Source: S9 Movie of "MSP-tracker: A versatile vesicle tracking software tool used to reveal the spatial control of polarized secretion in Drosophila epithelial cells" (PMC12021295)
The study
The authors hold a labelled cargo in the endoplasmic reticulum of Drosophila ovarian follicle cells, release it synchronously by adding biotin (the RUSH system), film post-Golgi vesicles in live egg chambers, and track them with software plus manual curation.

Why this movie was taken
It tests dynein's role in moving Nidogen, a secreted basement membrane protein. Egg chambers are stage 8 and heterozygous for Dhc8-1, a dominant dynein heavy chain mutation known to slow dynein-dependent RNA transport. The grey signal is SBP-SNAP-Nidogen labelled with SNAP-SiR; Golgi mini-stacks and ER can also appear in this channel. Zeiss Airyscan fast mode. A title card comes first. Part 1: cross-section through the follicle cells, 3.8 frames per second (the paper's figures place apical at the top, basal at the bottom). Part 2: section through the basal side of the cells, 2.3 frames per second. The right-hand panel repeats the left with coloured lines for tracks of at least 1 µm net distance. The colour code for the lines, scale and exact time after biotin are not given in the caption.

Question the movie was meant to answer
How do Nidogen vesicles move, and in which directions, when dynein carries this mutation?

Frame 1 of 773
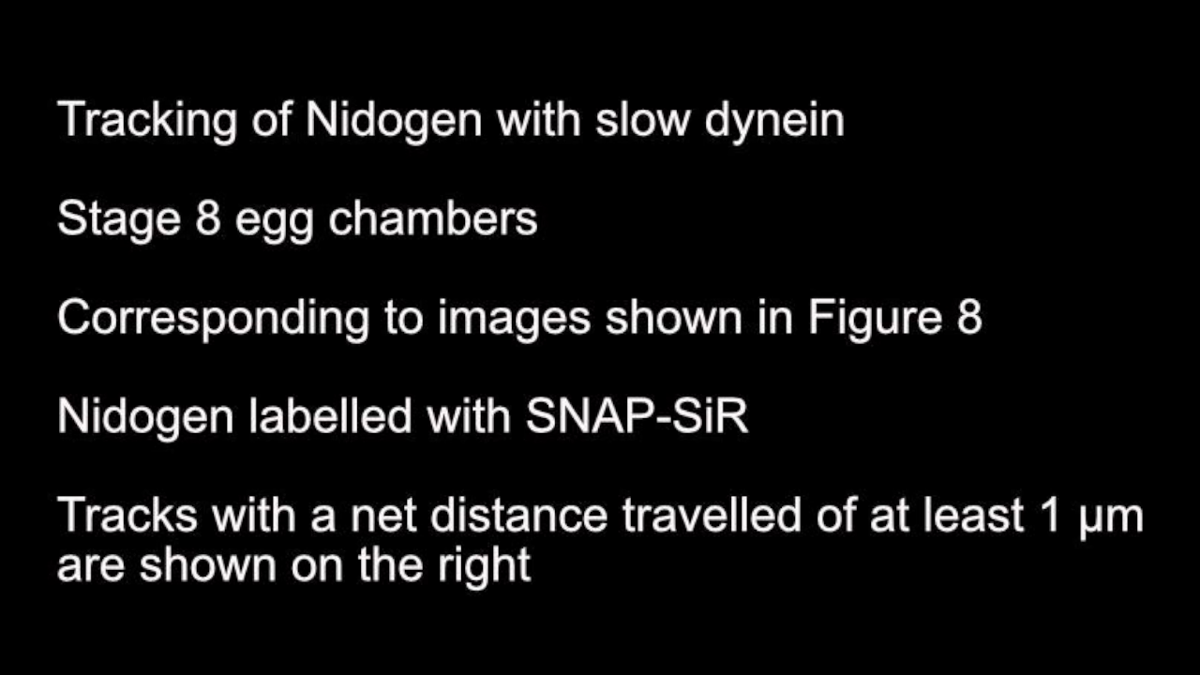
The follicle cells in this experiment form a one-layered epithelium around the germline, with their apical sides facing inward and their basal sides resting on the basement membrane they help build. They make Nidogen in the endoplasmic reticulum, pass it through scattered Golgi mini-stacks and send it out in vesicles, normally mainly across the basal surface. In RUSH, a streptavidin hook holds SBP-tagged Nidogen in the ER until biotin displaces it, so a synchronous wave of cargo leaves.

From other work, most lateral microtubules in these cells have minus ends apical and plus ends basal, while another array lies in the plane of the basal cortex. Dynein walks toward minus ends and most kinesins toward plus ends, so dynein should drive apical runs in cross-section. Dhc8-1 heterozygotes also keep a normal heavy chain copy, so dynein should be impaired rather than absent. If dynein carries Nidogen, its minus-end-directed runs should slow; basal runs should be spared if kinesin alone powers them, although opposing motors on one vesicle can affect each other.

The frame is a title card naming slow dynein and stage 8, so it shows no cells and the state of the transport cannot yet be judged. Detecting slowing will also need a wild-type comparison.

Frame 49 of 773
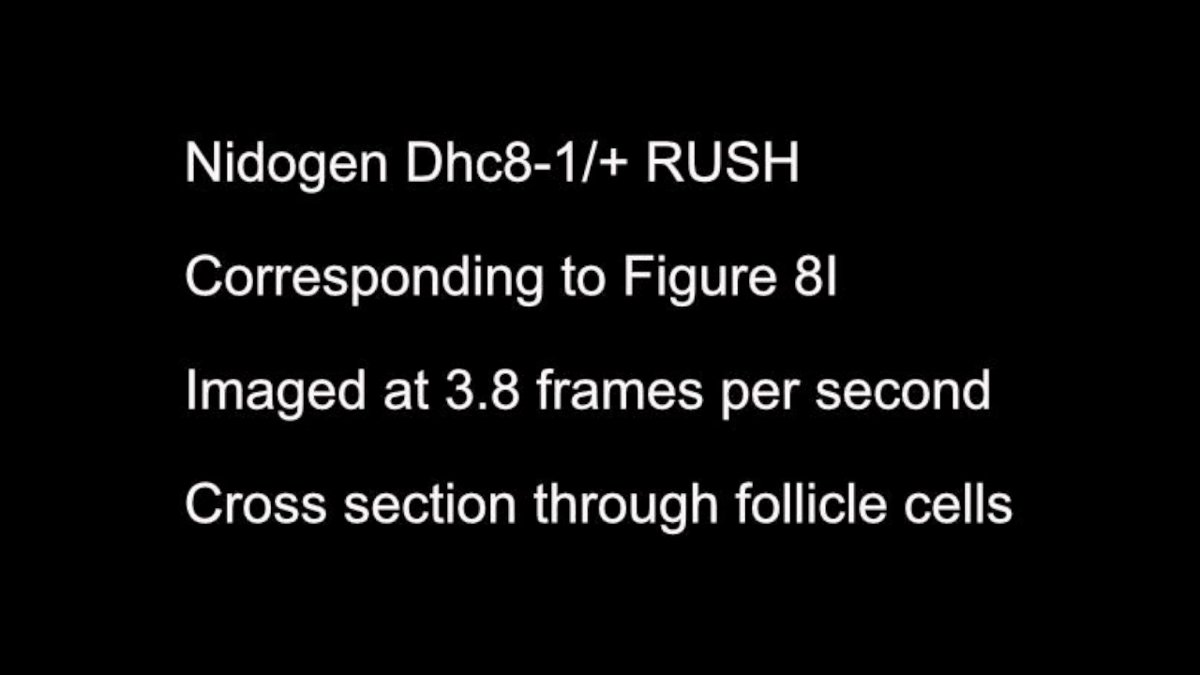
The follicle cells are still out of view: this second card confirms the Dhc8-1/+ genotype and introduces the cross-section, so nothing can yet be said about Nidogen transport. This plane suits the question because it contains the apical-basal axis, along which most lateral microtubules run, so runs toward opposite microtubule ends should appear as movement in opposite directions.

At 3.8 frames per second, images are about 0.26 s apart. In other cells, dynein and kinesin carry vesicles at roughly 0.5 to 2 µm per second, so a running vesicle should step about 0.1 to 0.5 µm between images, short enough to follow if vesicles are not crowded. The 1 µm net-distance cutoff favours sustained runs over jiggling or back-and-forth motion. It could also hide part of a dynein defect, because vesicles that stall early or leave the focal plane before covering 1 µm would not be drawn.

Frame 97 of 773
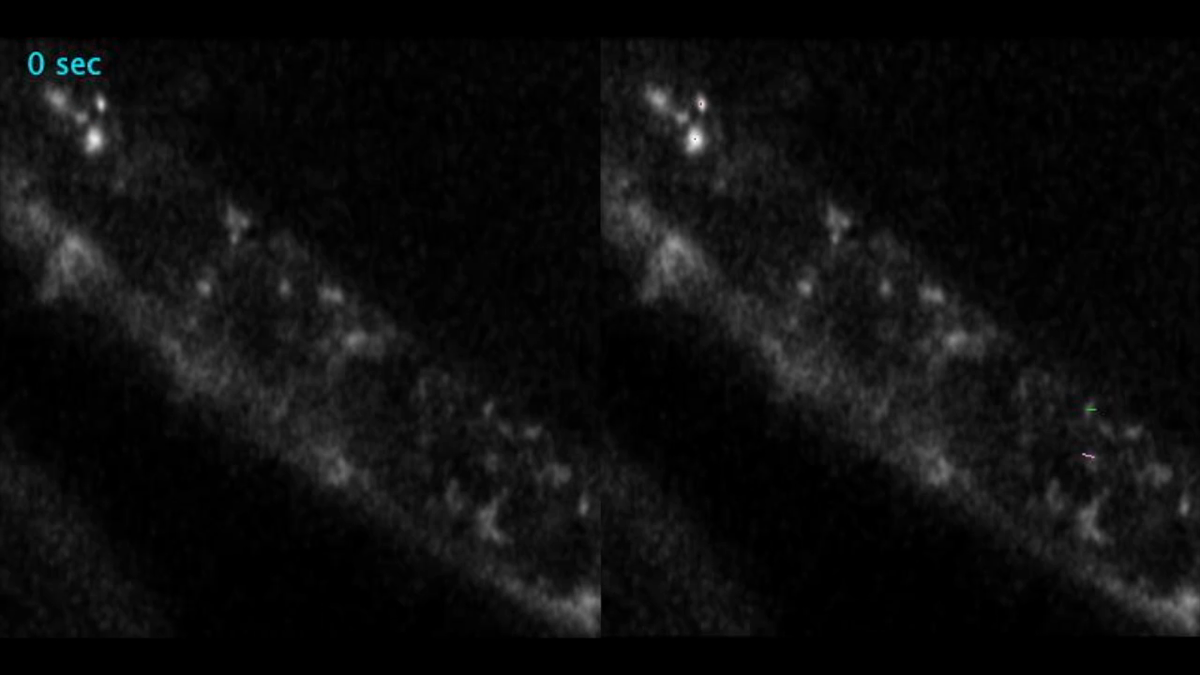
The follicle cells now come into view with Nidogen spread through several steps of the secretory pathway at once. Diffuse signal, strongest along the lower margin, is probably cargo still in the ER, while the scattered larger or irregular spots are plausibly Golgi mini-stacks, and some of the smaller ones could be post-Golgi vesicles. A still image cannot separate these; sustained movement can.

The layer runs obliquely, and by the paper's convention its upper edge is apical, facing the unlabelled germline, and its lower edge basal. Many discrete spots lie in the apical half, but that alone does not show apical transport, since Golgi stacks there would look the same.

The movie's clock reads 0 s, so this marks the start of the recording, not necessarily of biotin release. Two short track segments are already drawn, and a mark sits on the smaller of two bright apical neighbours but not on the larger. That is too little to judge direction or any dynein-related slowing.

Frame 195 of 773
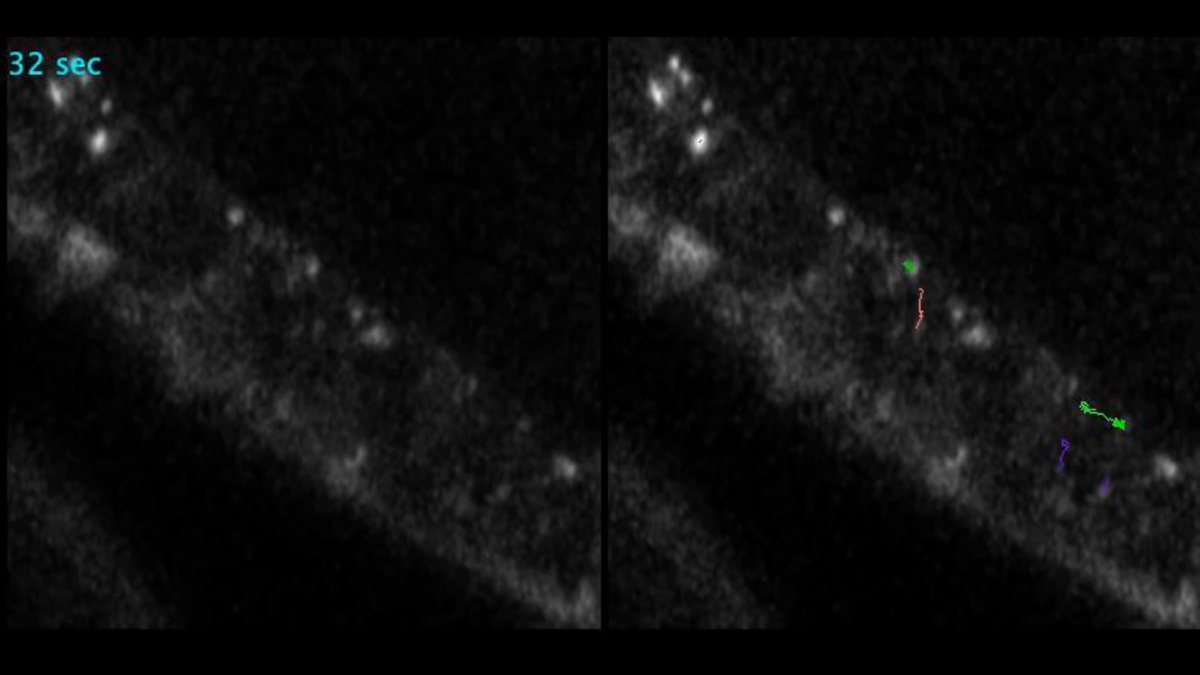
The follicle cells still move Nidogen along their apical-basal axis despite the mutant dynein, and because each track grows with its vesicle, direction can be read. A carrier emerges beside the larger bright apical spot at about 8 s, runs basally, then bends obliquely and deeper by 13 s. Others also run basally, one reaching the basal margin at 18 to 19 s. A few go the other way: one rises through mid-layer at 20 to 21 s, and another climbs to the apical edge between about 23 and 27 s. With the usual microtubule polarity, basal runs are plus-end and probably kinesin-driven, apical ones minus-end and probably dynein-driven.

Just under the apical surface, one vesicle stays almost still until about 14 s, runs along that surface within about 2 s, then hovers through 32 s. Such run-and-pause motion suggests intermittent motor engagement followed by tethering or stalling; pauses alone cannot be blamed on dynein, since vesicles also pause in healthy cells.

The smaller bright apical spot moves up against its larger neighbour by 5 s, lingers, then leaves back the way it came by about 13 s, as a mobile carrier making a temporary contact would. The larger spot barely moves, like a Golgi stack or docked carrier. The diffuse basal signal persists, consistent with cargo remaining in the ER.

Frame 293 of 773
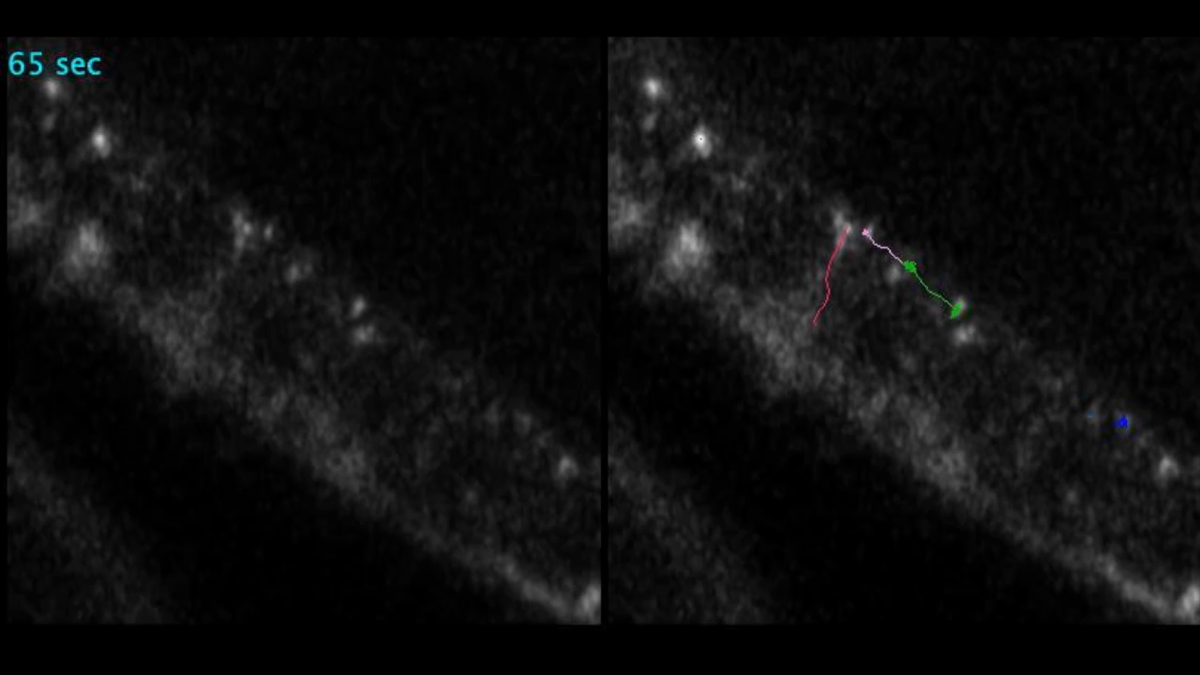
The follicle cells carry Nidogen both ways along their height in this interval. A track first marked deep in the layer at 59 s reaches the apical edge by 65 s, crossing a little over half the epithelium's depth in about 6 s, and another carrier climbs from the basal half into the apical half between 38 and 42 s. If microtubules here have their usual polarity, these are minus-end runs, so probably dynein-driven; one normal heavy chain copy could sustain them. Without a scale or wild-type comparison they cannot show whether the runs are slow.

Basal runs are more numerous: two carriers descend between about 31 and 36 s, two more at 47 to 51 s, and another covers over a third of the depth between 60 and 63 s. These are probably kinesin-driven plus-end runs, so traffic toward the secreting surface continues.

Just under the apical surface, a vesicle still paused at 39 s runs along the surface by 42 s, then lingers near a brighter spot for over 20 s. From about the same starting place, another carrier travels the opposite way between 59 and 61 s and then stops. Such two-way traffic could reflect opposing motors on shared tracks, or one motor on mixed-polarity microtubules. The diffuse, probably ER-held, Nidogen remains, with no obvious decline.

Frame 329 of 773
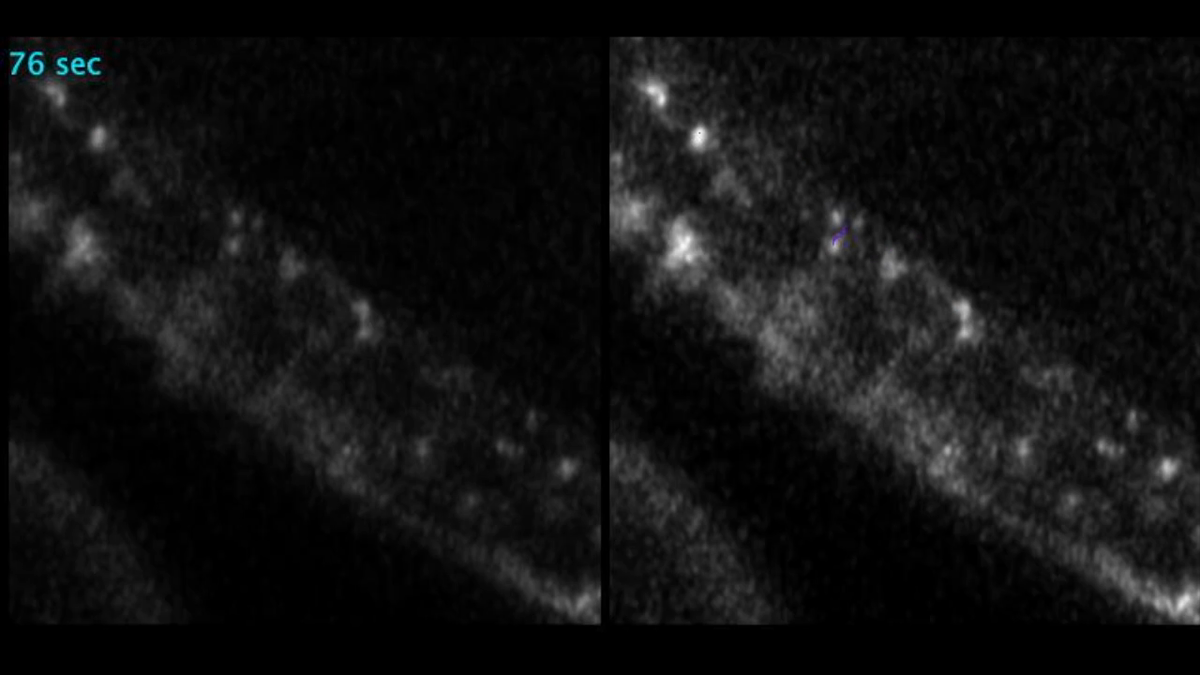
Nidogen carriers in these follicle cells keep switching from rest to directed basal runs. A carrier holding still just under the apical surface until 66 s then runs basally, covering nearly half the layer's depth by 69 s, and a second makes a shorter basal run between 68 and 70 s. With the usual microtubule polarity these are plus-end runs, probably kinesin-driven, and such a pause followed by a run suggests a motor engaging or winning over an opposing one.

Just under the apical surface, a track extends by 66 s, then doubles back over itself by 68 to 71 s. That reversal fits opposing motors or mixed microtubules, and its small net displacement shows how motion can continue without delivery. Another carrier runs along the surface toward a bright apical cluster between 70 and 72 s, and between 74 and 76 s a third runs up against a neighbouring spot until the two can no longer be separated.

The vesicle lingering near a brighter spot is tracked there until 68 s; two close spots remain at 76 s, nearly unresolved, so docking is possible in both places but fusion is not shown. Whether dynein is slowed still cannot be judged without wild-type speeds.

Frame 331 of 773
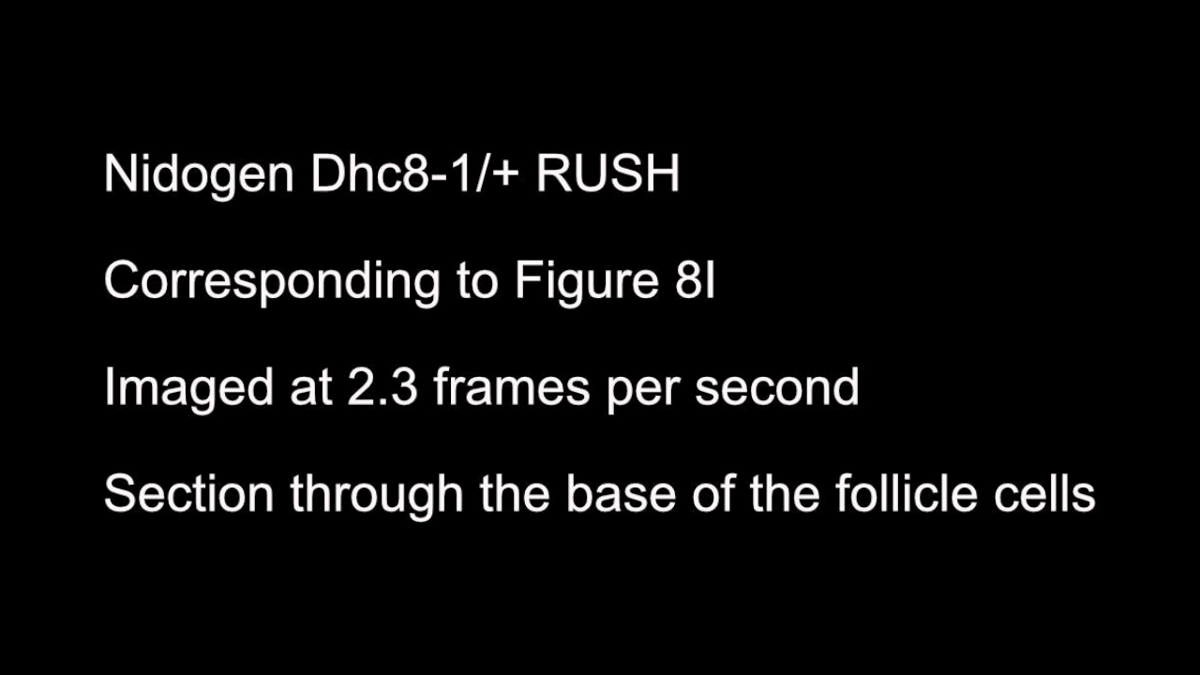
The follicle cells are out of view again, so the cross-section ends with Nidogen carriers seen running both apically and basally, and its last frame cannot settle whether dynein is slowed. The card announces a plane through the cell bases in the same Dhc8-1/+ genotype.

This plane asks a different question: how carriers move beneath the surface that faces the basement membrane. In other work, basal microtubules lie mostly perpendicular to the egg chamber's long axis, with a bias rather than a uniform direction in where their plus ends point. Such tracks could spread Nidogen across the basal cortex and toward preferred exit sites. Because polarity is mixed, travel direction alone will identify dynein or kinesin less reliably here.

At 2.3 frames per second, images are about 0.43 s apart, so typical motor speeds would give steps of roughly 0.2 to 0.9 µm. Fast carriers will be harder to link, and speeds should be compared with wild type in the same plane.

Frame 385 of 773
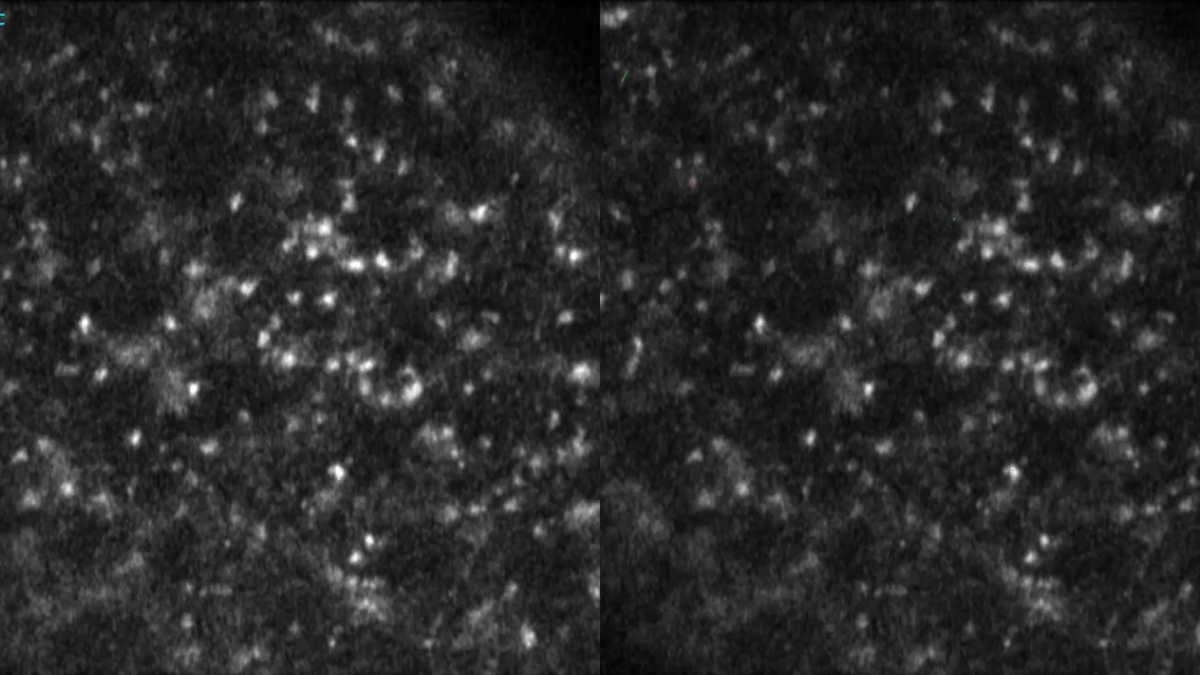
The follicle cells hold abundant Nidogen near their bases, much of it already packed into discrete compartments in the plane where carriers must travel before secretion across the basal surface. Small puncta are plausible post-Golgi carriers, while larger bright spots could be Golgi mini-stacks and the hazy patches nearby ER. Some may instead be Rab10 compartments: in other follicle cells, Rab10 marks a compartment that contains basement membrane proteins on their way out (PMC10939200). A curved chain of bright puncta might be a row of mini-stacks, since Drosophila Golgi are typically dispersed rather than joined in a ribbon, or several carriers clustered together. The dimmer mesh between them is probably cargo still in the ER.

The puncta show no obvious common alignment, but position in a still image says little about the microtubules beneath, whose direction only runs can reveal. No continuous sheet of secreted Nidogen is evident, so the section probably lies inside the cells, or released cargo is too dilute to stand out.

Only a few tiny track marks are drawn, as expected at the start of a sequence, so neither direction nor slowing by mutant dynein can be judged yet.

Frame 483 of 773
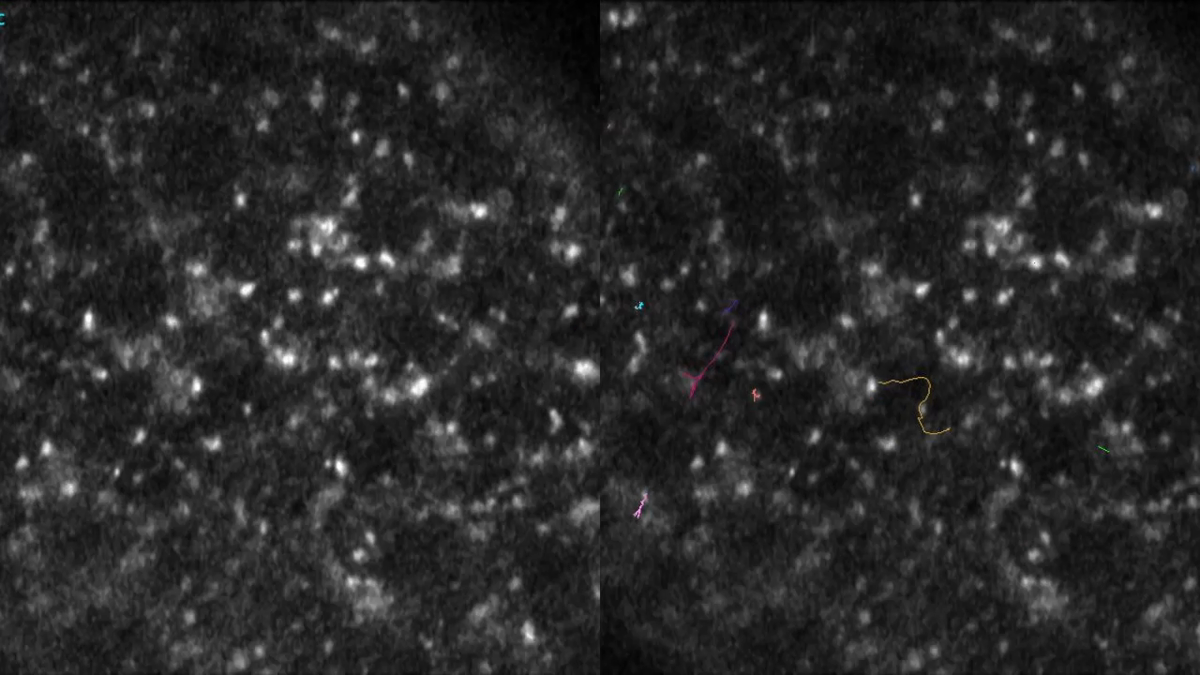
Nidogen carriers at the base of these follicle cells still make sustained runs despite the mutant dynein, but their routes bend, pause and double back. One track starts beside a bright punctum at the edge of a hazy patch, runs straight outward, turns nearly at a right angle, tangles briefly, then heads off again. The punctum may be a Golgi mini-stack and the haze nearby ER, so the start suggests, without showing, budding there; the sharp turn could mark a switch between crossing microtubules. Earlier, another carrier ran toward the same patch and curved around its far edge, so local traffic goes both toward and away from it. A third carrier nearly closes a loop, and a fourth jitters before a fairly straight run.

This mixture fits mixed-polarity basal microtubules, opposing motors or both, so neither slowed dynein nor its share of the runs can be read out. The curved chain changes shape slightly but stays put, as do the large clusters, favouring anchored Golgi stacks or Rab10 compartments over grouped carriers.

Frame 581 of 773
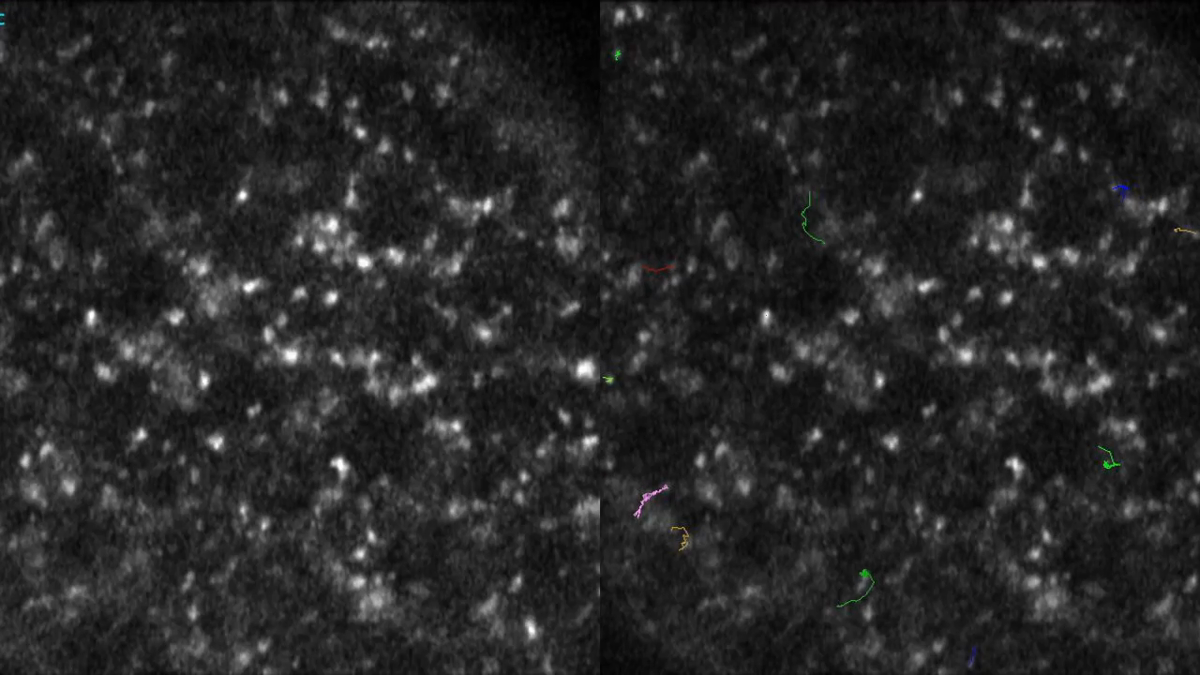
The follicle cells send another Nidogen carrier out along nearly the same first stretch as the earlier one. Its track begins beside the same bright punctum and hazy patch and runs straight outward, about a punctum's width from the earlier path, but then turns to the opposite side and doubles partway back. Repeated departure strengthens the case that this is an exit site served by a persistent microtubule, or by neighbouring parallel ones; the divergent turns fit a crossing where carriers can switch tracks or motors, though budding itself is still unresolved.

Elsewhere, two carriers make short runs, hook around, and then jitter in place through the rest of the interval. They are probably tethered or held between opposing motors, and neither visibly delivers its cargo. Another shuffles back and forth throughout, gaining ground only slowly, while a few neighbours make brisk, fairly straight runs. Mobility therefore differs strongly among carriers in the same mutant tissue, so stalling cannot be assigned to weakened dynein. The larger clusters barely move, as expected of Golgi stacks.

